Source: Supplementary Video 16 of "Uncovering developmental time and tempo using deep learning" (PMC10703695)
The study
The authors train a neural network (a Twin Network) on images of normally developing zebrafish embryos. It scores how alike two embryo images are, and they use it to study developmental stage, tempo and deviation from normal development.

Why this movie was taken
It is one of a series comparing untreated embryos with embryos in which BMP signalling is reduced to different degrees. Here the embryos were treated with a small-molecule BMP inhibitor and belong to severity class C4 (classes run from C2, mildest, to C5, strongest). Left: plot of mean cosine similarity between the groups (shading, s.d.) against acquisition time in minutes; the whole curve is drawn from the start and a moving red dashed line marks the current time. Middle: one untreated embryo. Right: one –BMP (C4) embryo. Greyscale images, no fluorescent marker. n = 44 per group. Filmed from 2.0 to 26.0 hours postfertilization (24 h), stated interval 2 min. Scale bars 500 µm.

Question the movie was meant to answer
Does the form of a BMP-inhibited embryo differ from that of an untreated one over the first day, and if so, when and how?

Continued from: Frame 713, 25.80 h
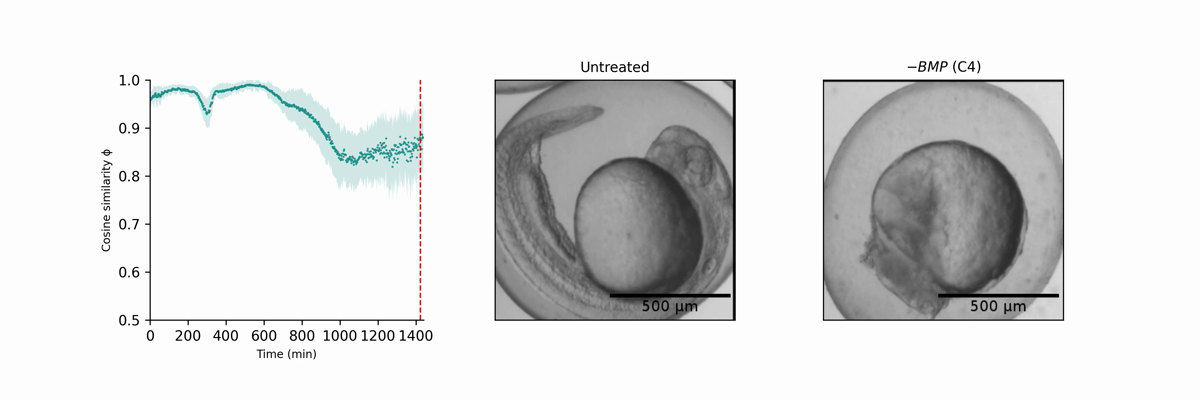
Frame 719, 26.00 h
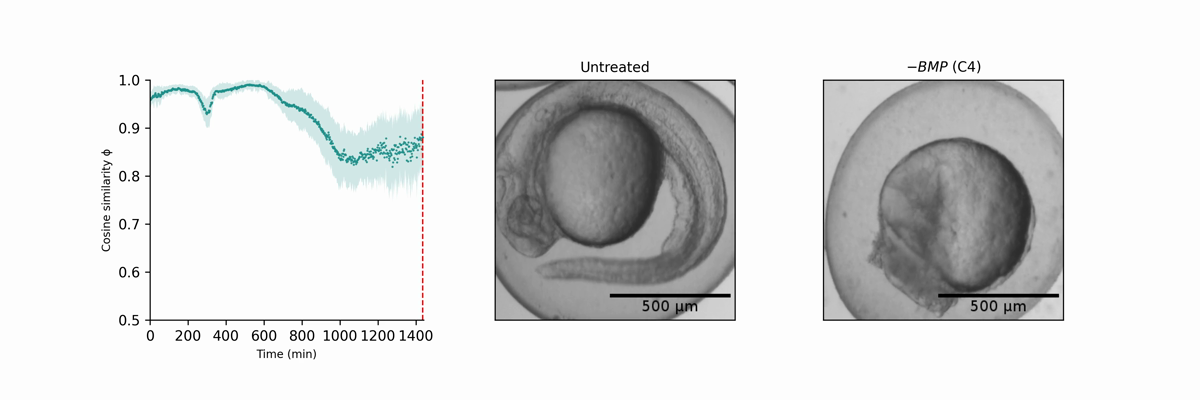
The untreated embryo keeps making large turns up to the last frame, now rolling as well as turning in the plane. Its head crosses about half a circle by 25.87 h, is back on the far side by 25.90 h with one eye at the head's edge, and by 26.00 h the embryo has almost regained its 25.87 h pose. It may have gone full circle head-first or swung back and forth; bouts of myotome contraction could do either. At 25.90 h a thin rim borders the segmented tail, probably the median fin fold. Its ventral part is among the tissues most sensitive to BMP loss: the mildest dorsalized class, C1, lacks just the ventral tail fin (PMC5658070).

The BMP-inhibited embryo again moves only with its chorion and ends with an intact yolk and a short, folded posterior wedge.

Form therefore differs lastingly from about 12 h, well after the early BMP patterning that probably causes it. Mean similarity ends near 0.88, still far below its earlier 0.99, and varied poses probably contribute to its scatter.

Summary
Both zebrafish embryos cleave, form a blastoderm and spread it over the yolk by epiboly, the treated one later: it starts at an earlier cleavage stage and has covered only about half its yolk at 8.02 h. A BMP gradient normally assigns ventral fates around gastrulation, so its loss would alter cell fates hours before shape. At 11.03 h the treated embryo has almost or fully enclosed its yolk, so epiboly largely survives BMP reduction, while the untreated embryo raises first its tail bud and then its head end.

From about 11.5 h the treated embryo elongates, becoming a pear with a narrow neck by 13.77 h, probably as expanded dorsal mesoderm squeezes the yolk. By 15.50 h the yolk has rounded up and posterior tissue has crowded into a folded knot. The untreated embryo shows somites by about 12.8 h, frees its tail from about 15.5 h and coils vigorously from about 20.4 h. At 26.00 h it has an eye, a segmented trunk and a long tail; the treated embryo keeps its intact yolk and short posterior wedge.

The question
Yes: form differs lastingly from about 12 h. The 11.03 h frame still pairs two rounded embryos, with mean similarity near 0.99; by 13.77 h the treated yolk is pear-shaped, and at 20.52 h a compact posterior knot contrasts with a long tail. Similarity falls to about 0.83 near 20 h and ends near 0.88.

The movie answers clearly when and how the overall form departs. It answers only partly for tissues: one embryo per group is shown, without fate markers, and no untreated-versus-untreated curve gives a baseline. Dorsalization is thus inferred from shape and treatment, though a bmp2b mutant in the same series, given no inhibitor, is likewise drawn out along its axis. Late similarity also reflects pose.

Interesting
First, mean similarity dips to about 0.93 near 7.0 h, then recovers. The groups may pass through early epiboly at slightly different times. I am fairly confident that BMP loss is not the cause, since the treated embryo shown lagged from the start and the untreated group shows a shallower dip at about the same time against Shh-inhibited embryos. Realigning embryos by early stage, with vehicle-treated siblings, should remove the dip if so.

Second, the pear shape is transient: the yolk rounds up without bursting as the posterior tissue folds. C3, C5 and bmp2b-mutant embryos in the series also elongate and then round up, so this seems a general course of BMP loss. A contracting mesodermal band could expel yolk from the neck, but this is tentative. Light-sheet imaging of labelled mesoderm and actin, with laser cuts across the neck, would test for tension.

Third, the treated embryo shows no visible coiling, and late similarity rises without recovery of form. Stillness could mean poor leverage or a motor defect, which I cannot separate; fast imaging of muscle calcium and touch tests would. Varied untreated poses probably add scatter, which grows at about the time coiling starts, but they do not readily explain the rise, because the same untreated group shows no clear rise against C5 or bmp2b-mutant embryos. Milder embryos within C4 may drive it; following each embryo's own curve, with both groups anaesthetized, would check this.

